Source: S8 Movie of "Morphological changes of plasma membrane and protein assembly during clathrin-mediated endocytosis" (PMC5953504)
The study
The authors combine high-speed atomic force microscopy (AFM), which scans the cell surface with a fine tip, with confocal fluorescence microscopy, to follow membrane shape and protein location together during clathrin-mediated endocytosis in living COS-7 cells (monkey kidney, fibroblast-like). They also test what actin and other proteins do in it.

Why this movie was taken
It is the drug-treated case, filmed after adding cytochalasin B, an inhibitor of actin polymerization (2 µM). Left panel, labelled EGFP-Clathrin: confocal image of EGFP-tagged clathrin light chain a (green), which marks clathrin assemblies; some spots may be vesicles already inside the cell or pits on the lower surface. Right panel, labelled AFM: topography of the cell surface in grey, normally lighter where higher; membrane pits appear as small dark spots. The two images are aligned to the same area, 6.0 × 4.5 µm, but not perfectly synchronized. Images every 10 s, at 28 °C; no clock or scale bar is visible in the frames supplied.

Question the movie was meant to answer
How do clathrin spots and membrane pits behave over time when actin polymerization is inhibited?

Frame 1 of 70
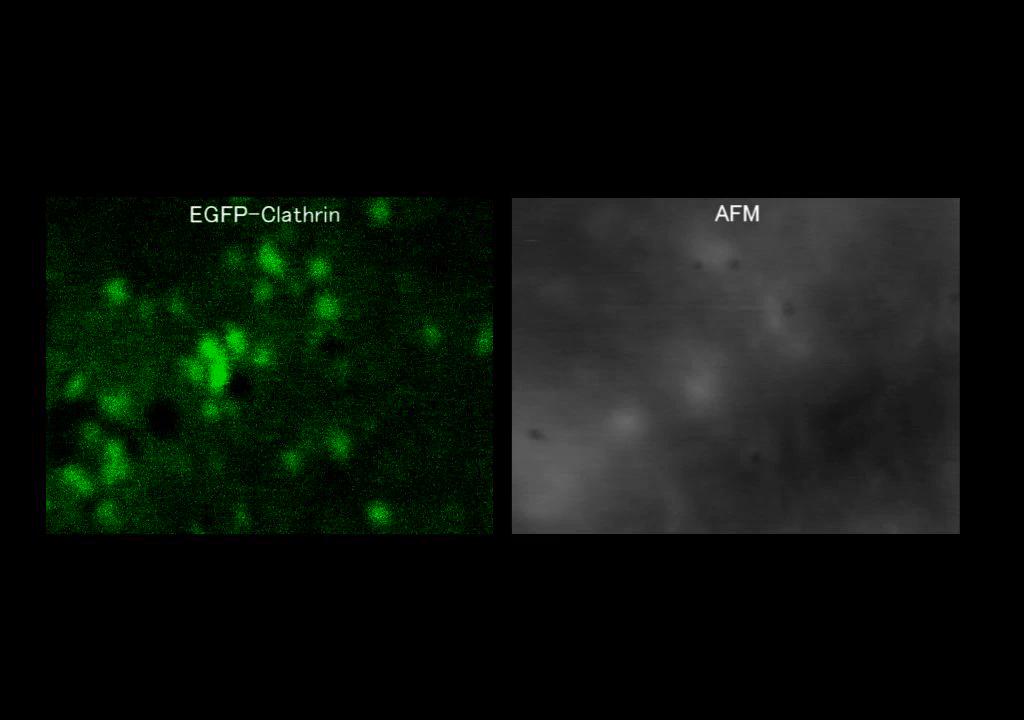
In this COS-7 cell, clathrin triskelia and adaptor proteins assemble into coats on the inner face of the plasma membrane, gather cargo and help bend the membrane into a pit. Dynamin then cuts the neck, and the freed vesicle sheds its coat. In many cells, branched actin assembles around late pits and helps deepen, narrow or close them, with its importance rising with membrane tension. Cytochalasin B caps growing filament ends, so the movie asks which steps continue when actin cannot polymerize: coat assembly, pit opening or closure.

At this first frame, already under drug, the cell holds roughly thirty EGFP-clathrin spots of varied brightness, but the AFM tip finds only about five open pits. Four lie on or beside a clathrin spot, so coated, open pits exist despite the inhibitor; one frame cannot say whether they are progressing or stalled. The many spots without a pit, including the brightest cluster, may be flat or very shallow coats, closed pits, internal vesicles or coats on the lower surface.

Round gaps in the diffuse clathrin signal match raised bumps in the AFM image, so these are probably organelles, perhaps vacuoles or lipid droplets, excluding cytosol and pushing the membrane up.

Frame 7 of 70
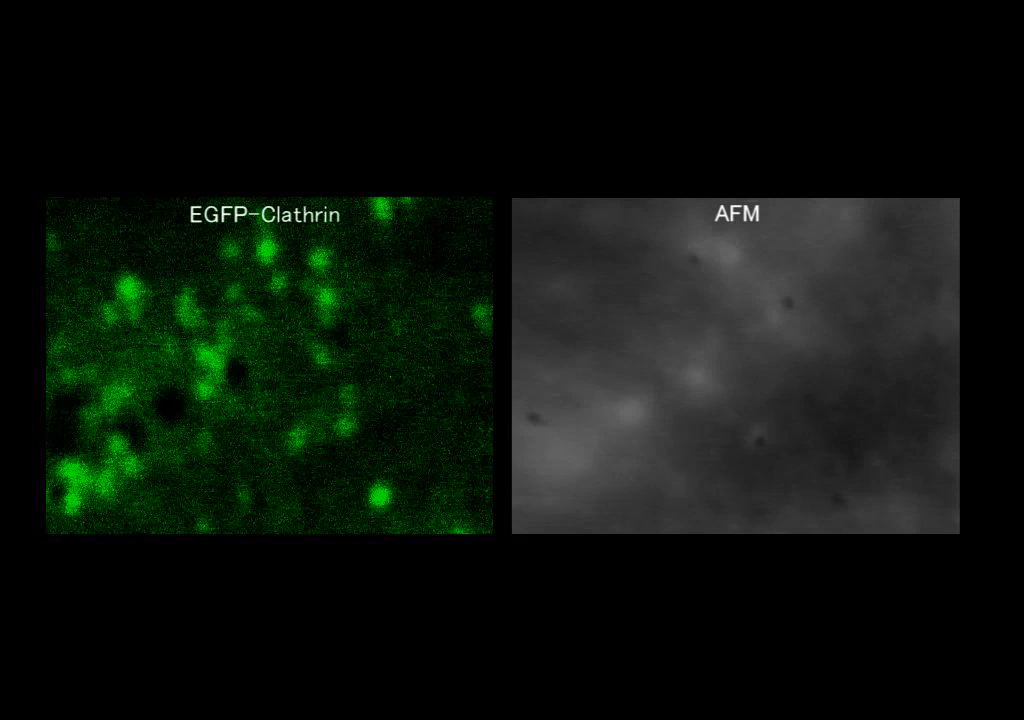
Without actin polymerization, this cell can still open a pit, and one pit disappears. Near the lower edge, a clathrin spot with no detectable pit brightens, and by the last two frames the tip finds a small pit beside it. The coat was there about 50 s before the opening, which supports reading some pitless spots as flat or shallow coats. Beside the upper bump, one of two neighbouring pits is already faint at 20 s and gone at 30 s, while its clathrin spot stays bright for the rest of the interval. It may have closed with the vesicle still coated, but flattening back is not excluded. The other four pits stay open with little change, so they have lasted at least 60 s under drug; it is too early to call them stalled.

The bright central cluster rearranges every 10 s and partly disperses, with no pit above it. Such mobility favours internal clathrin-coated membranes, perhaps endosomes, probably carried on microtubules, which cytochalasin B does not target.

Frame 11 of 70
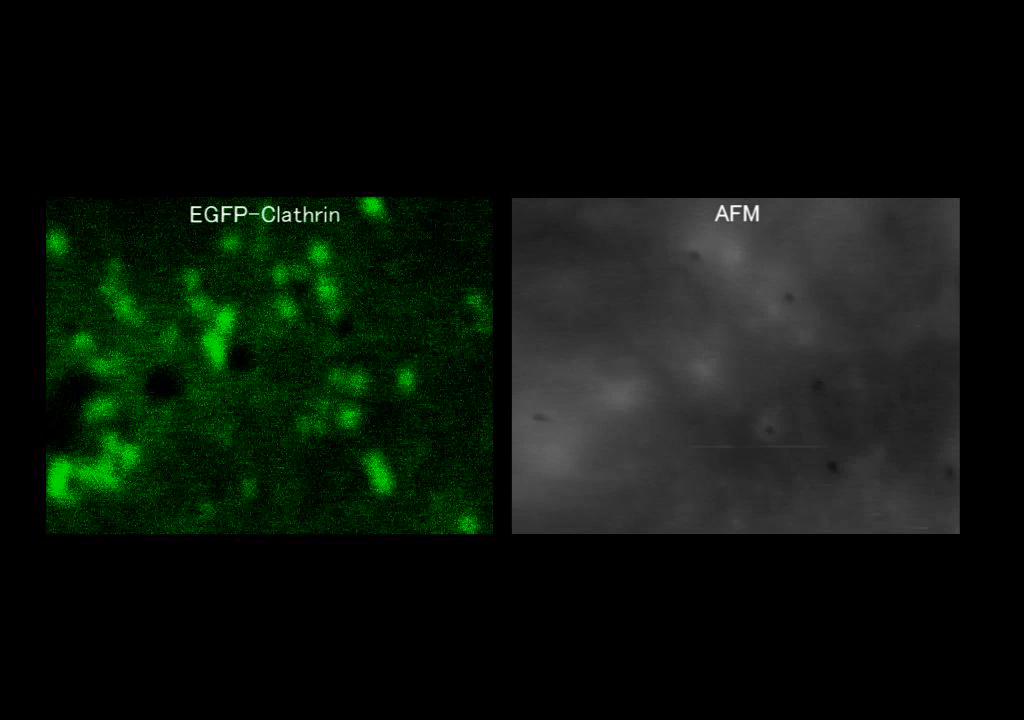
Without actin polymerization, the cell keeps starting pits faster than it visibly closes them. Two more openings become clear over these 40 s, and none of the existing ones disappears. One new pit appears beside a clathrin spot that was already there, so a pre-existing coat again precedes a detectable opening. The other, at the edge of the area, has no obvious clathrin spot, so it may be clathrin-independent or have too little labelled clathrin to see. The pit that opened earlier beside the bright lower spot becomes more distinct while its clathrin persists, as if still deepening or widening.

The four older pits have now stayed open for about 100 s. That fits slow or blocked closure, although untreated pits can last this long.

Near the upper bump, the clathrin spot left behind by the pit that vanished earlier dims over about 20 s and is gone by the end, roughly 60–70 s after its opening was lost. Coat outlasting opening fits closure followed by uncoating or inward movement, though the delay is long for a vesicle that has just pinched off. The central cluster gathers again, then stretches, still fitting mobile internal membranes.

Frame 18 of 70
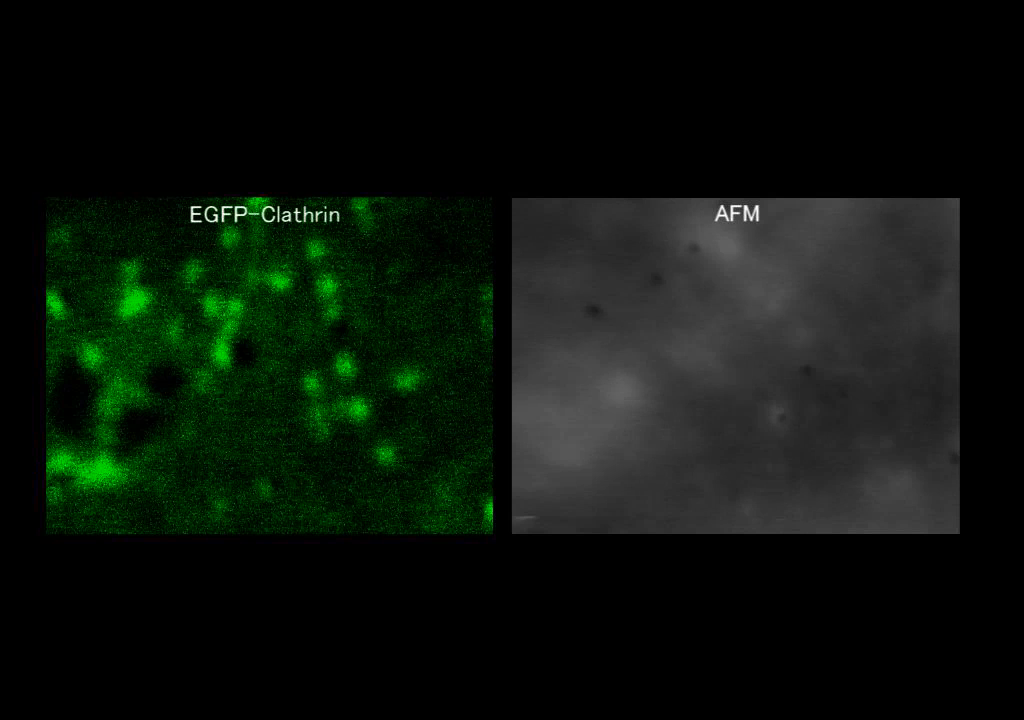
Pit turnover continues without actin polymerization: over these 70 s three openings are lost and two gained, which weakens the earlier idea that closure is blocked. The pit beside the bright lower clathrin spot is nearly gone after 50 s and undetectable 10 s later, roughly 100 s after it opened. Its elongated coat first contracts to one round spot, then dims after the opening is lost, as expected for closure followed by uncoating or inward movement. One of the four oldest pits also disappears after at least 120 s, while its clathrin stays. The pit at the far left is lost within 10 s, so it may have flattened back.

Among scattered clathrin left of the upper bump, a faint pit deepens as clathrin gathers into a bright spot, so coat growth probably continues after opening. A second pit appears nearby, beside existing clathrin.

Another clathrin-free gap enlarges at lower left, probably an organelle entering the focal plane.

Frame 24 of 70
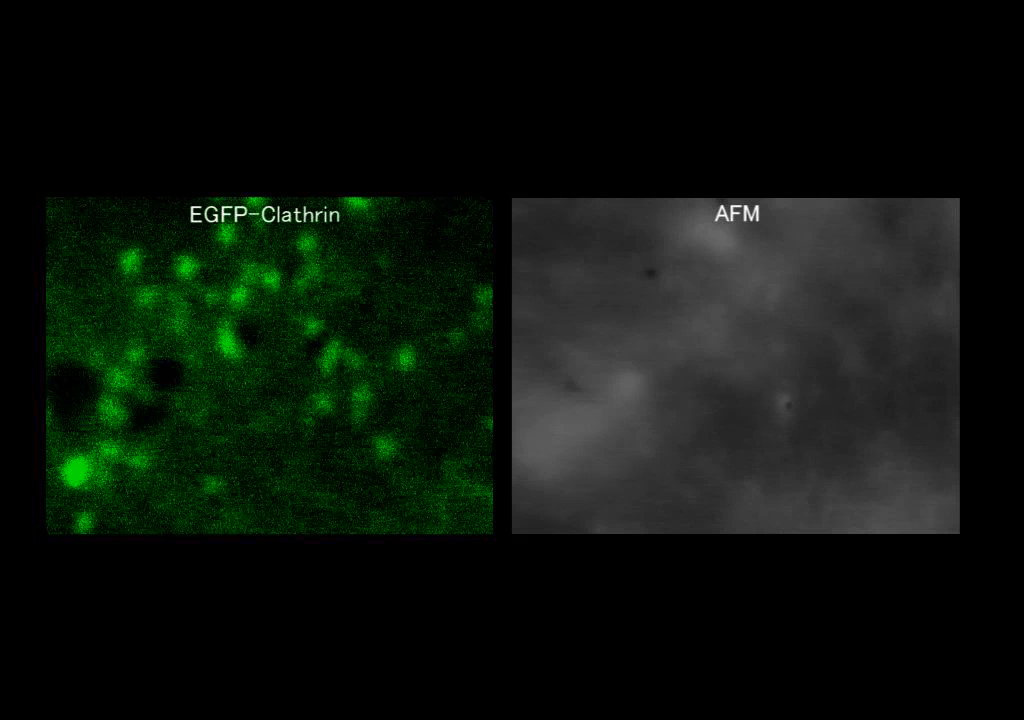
Pit loss now outpaces opening, so without actin polymerization this cell still removes pits: three disappear over 60 s, while one shallow new pit starts at the far left, over clathrin already there, in the last 10–20 s. The clearest loss is the pit left of the upper bump, whose coat grew after opening. It stays open about 30 s more, then vanishes within 10 s while its clathrin remains bright for at least another 10 s before falling sharply. That order fits closure, then uncoating or inward movement, better than coat disassembly letting the pit flatten.

The central pit vanishes within 10 s and its clathrin dims later. The pit nearest the bump, open for at least 210 s, fades more gradually while its clathrin persists, so closure and flattening both remain possible. In untreated COS-7 cells an actin-dependent membrane bulge covers most closing pits, in about 70% of events from one side (PMC10393992), and lasts 20–40 s in an untreated cell filmed at this same interval. I see none here, and 10 s sampling should not have hidden them all.

Two older pits stay open; the one with a raised rim has been open since the first frame, 230 s. The lower-left clathrin briefly forms a ring, then condenses into a spot, probably on an internal membrane.

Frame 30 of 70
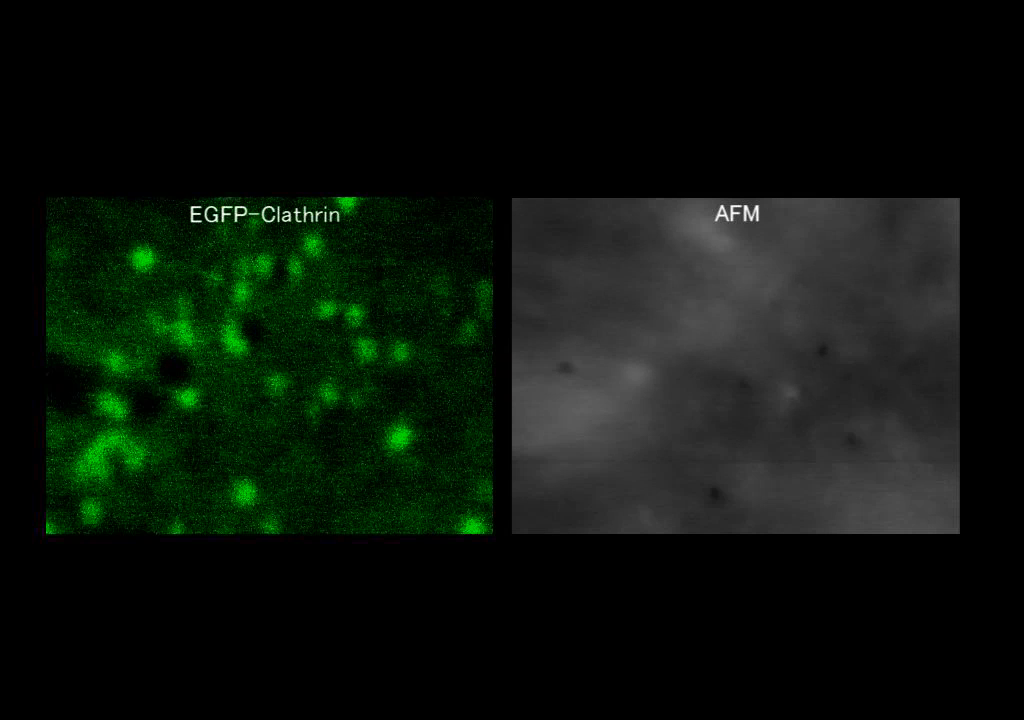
With actin polymerization still inhibited, pit formation recovers: four more pits become detectable in 60 s and the shallow far-left one deepens, while the two clearest earlier ones disappear. All five sit on or near clathrin. Near the lower edge, a clathrin spot comes first, then brightens as a faint dip becomes a distinct pit over about 20 s. The lower-right coat is present at least 40 s before its pit is detectable and also brightens, again suggesting coat growth alongside bending.

The upper pit is lost within 20 s; its clathrin stays for roughly 20 s more, then fades, repeating the order expected for closure followed by uncoating or inward movement. The rimmed pit, open since the first frame, shrinks away more slowly and is gone after about 270 s, leaving a raised patch and its clathrin. Its rim had been rising for about 200 s and now leans over the opening, so it could be an unusually slow closing bulge or simply a local elevation. So long a lifetime is still near the upper end seen in untreated COS-7 cells, 40 to about 300 s (PMC10393992).

A pitless clathrin spot shifts about 0.7 µm between organelle-like gaps in 20 s, then slows, probably an internal carrier.

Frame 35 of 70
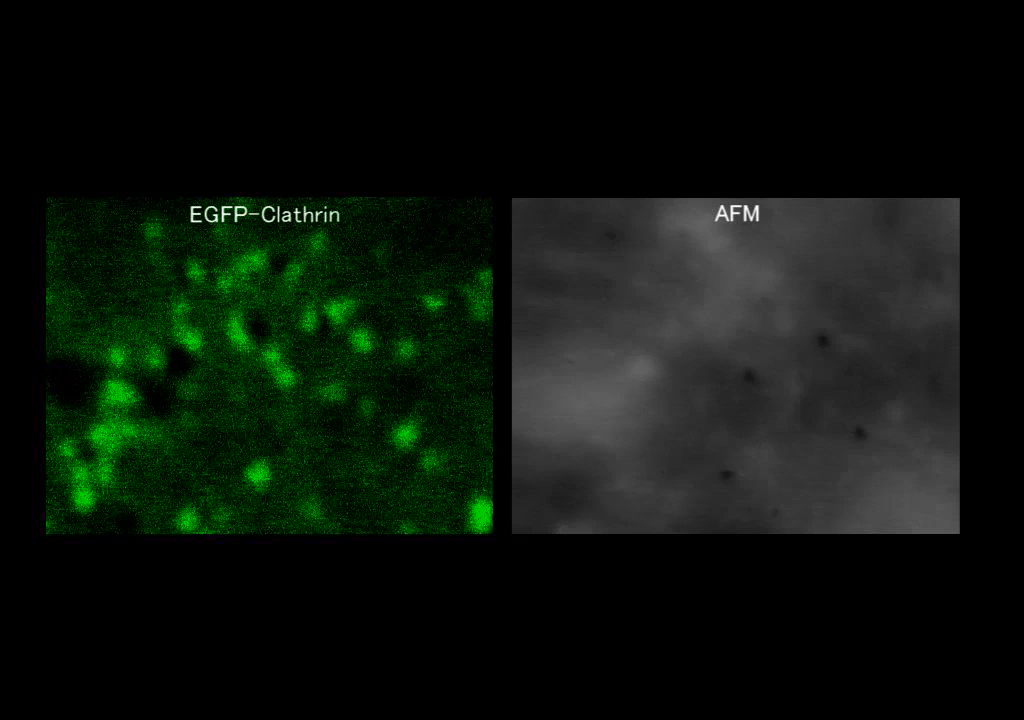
Pits already formed keep developing without actin polymerization. The central pit, barely detectable 50 s ago, becomes distinct over its persistent clathrin, and the lower-right pit also grows clearer beside a bright coat, so coat-associated bending probably continues under drug. The pit near the lower edge instead stays prominent for about 40 s, then narrows within 10 s while its clathrin remains bright. That could be the start of closure, but it is still open. Two faint dips near weak clathrin, one at upper left and one at the lower edge, may be new pits.

The far-left pit fades away within about 30 s and its clathrin persists, leaving closure and flattening unresolved. The raised patch left by the rimmed pit subsides before its clathrin clearly dims, so a closing-related bulge remains possible.

The mobile clathrin spot shifts about 0.5 µm in 10 s, pauses, then dims and is lost beside the changing lower-left cluster. It may have joined these probable endosomes or left focus.

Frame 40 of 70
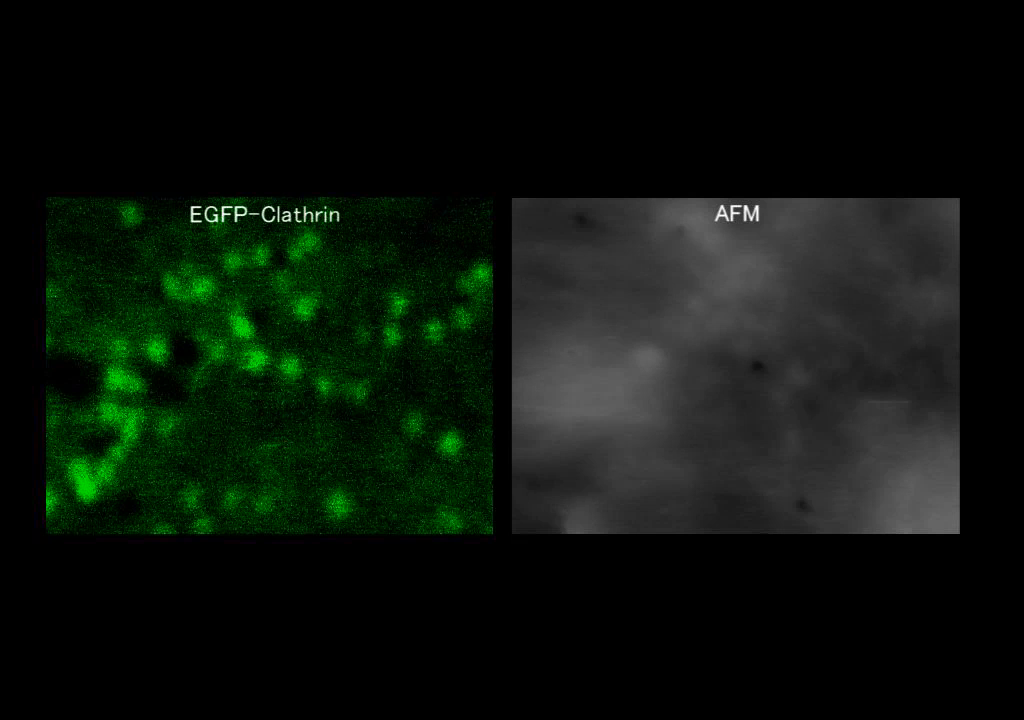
Without actin polymerization, the cell completes a burst of pit loss followed by clathrin loss. The narrowed lower-edge pit becomes undetectable within 10 s, while its coat stays bright at first, then drops sharply over the next 20 s. The right-hand and lower-right pits shrink within 10 s and are gone after 20 s. Both coats stay bright for at least another 10 s, then fade, though the lower-right one is still faintly present. Three repeats of this order strengthen the case for closure before uncoating or inward movement. No bulge covers the closing sites, so if these necks do seal, they probably do not need one.

The two faint dips from the last interval are now confirmed as pits. The lower-edge one deepens as its weak clathrin brightens, so coat growth and bending continue together. Each has shifted about 0.4 µm along with its clathrin, in different directions. The surface around the lower-edge pit moves with it by a similar amount, so there a whole patch of membrane flows; the upper-left pit moves further than its surroundings, so its coat may also be loosely anchored. The surface at the lower-right corner has been rising, probably pushed up by something beneath. The central pit stays open and becomes more prominent over its clathrin.

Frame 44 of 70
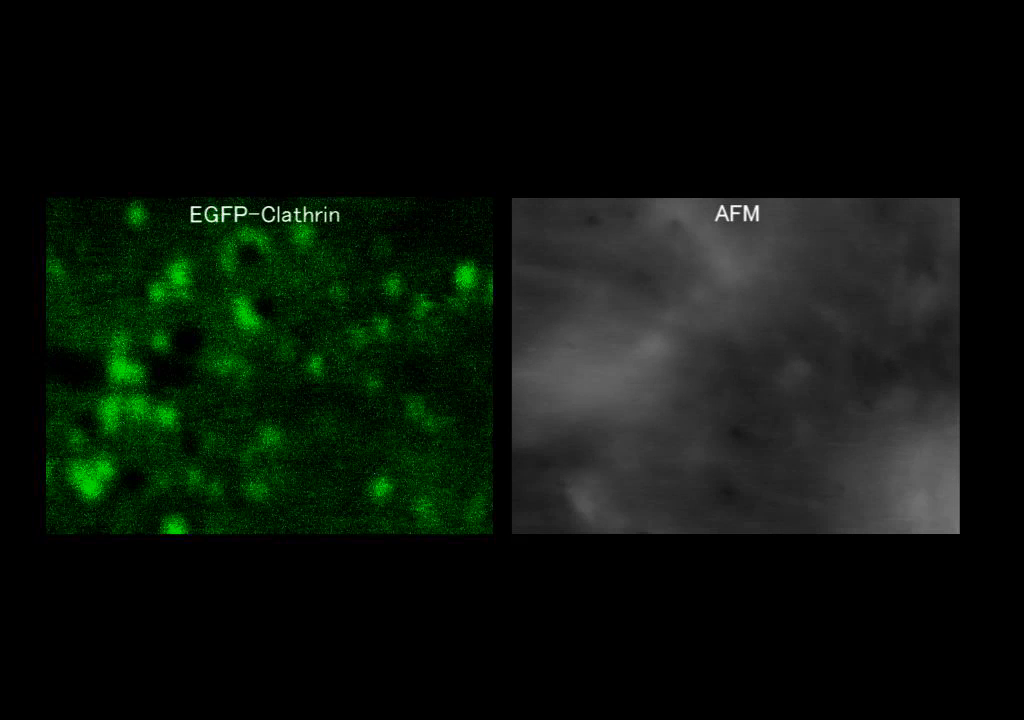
Without actin polymerization, the cell closes one pit, probably a second, and starts two more. The central pit shrinks within 10 s and is undetectable after 20 s, while its coat stays bright; clathrin then fades over the next 20 s, again consistent with closure before uncoating or inward movement. The lower-edge pit narrows over 20–30 s and is lost by the end, with its coat still bright. As it shrinks, pit and coat travel together about 0.6 µm, roughly twice as far as the surrounding surface. Part of this is therefore flow of a membrane patch beside the rising lower-right corner, and part is the coated pit's own movement, perhaps because loss of actin loosens its anchorage. No bulge covers either site. The upper-left pit is fainter but open.

Near the lower middle, a clathrin spot appears first, a faint dip follows about 10 s later, and a pit is clear by the end. A second dip forms beside a pre-existing coat.

Clathrin also partly encircles a cytosol-excluding gap near the top, probably coating a vacuole-like endosome or gathering on membranes around it.

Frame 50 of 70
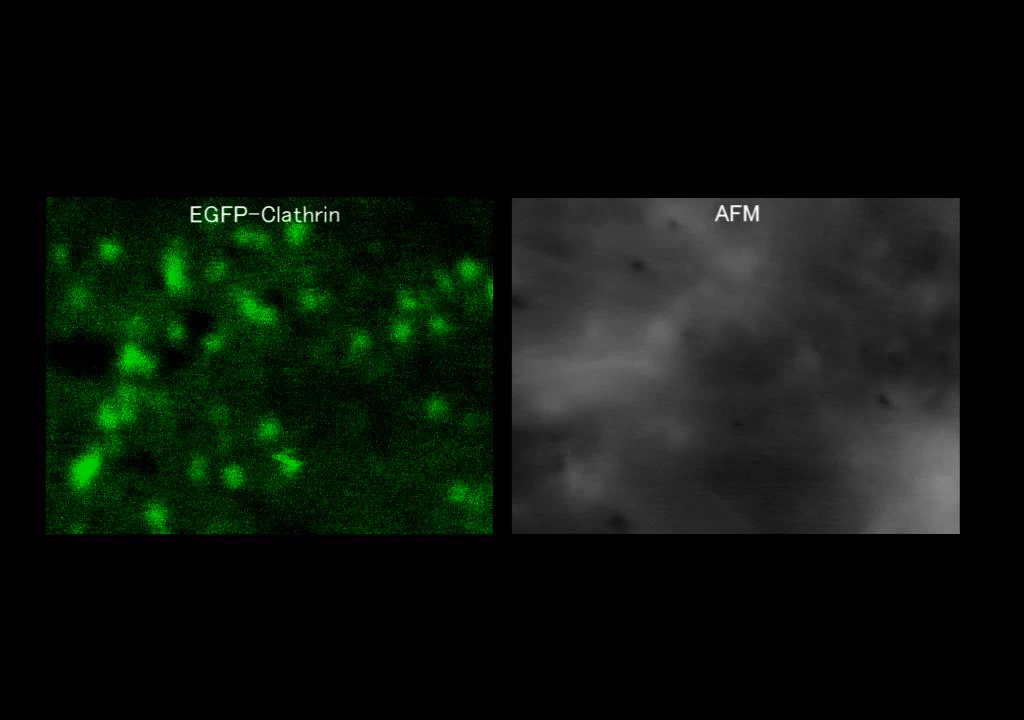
Without actin polymerization, pits keep opening as others narrow and disappear. The fading upper-left pit is lost in the first 10 s after about 100 s open; its coat is brightest over the next 10 s, then fades within another 10 s, as expected for closure followed by uncoating or inward movement. Beneath the upper-left surface, two neighbouring clathrin spots merge into one elongated coat over about 20 s, and a pit becomes clear directly over it, suggesting that patches can coalesce as the membrane bends. A right-hand pit emerges gradually beside existing clathrin, and another opens at the lower edge over a coat.

The lower-middle pit's coat is brightest while the pit is open. Pit and coat then shift about 0.3 µm together, and within 10 s the opening is lost while clathrin stays bright. The surface around it moves less in the same direction, so a loosely anchored coat may add to membrane flow here too. The pit just above it stays in place, enlarges for 20–30 s, then shrinks to a trace over persistent clathrin, as if closing. No bulge covers any of these sites.

The clathrin ring around the upper gap breaks into an arc and patches, probably remodelling of an endosomal coat or movement of surrounding carriers.

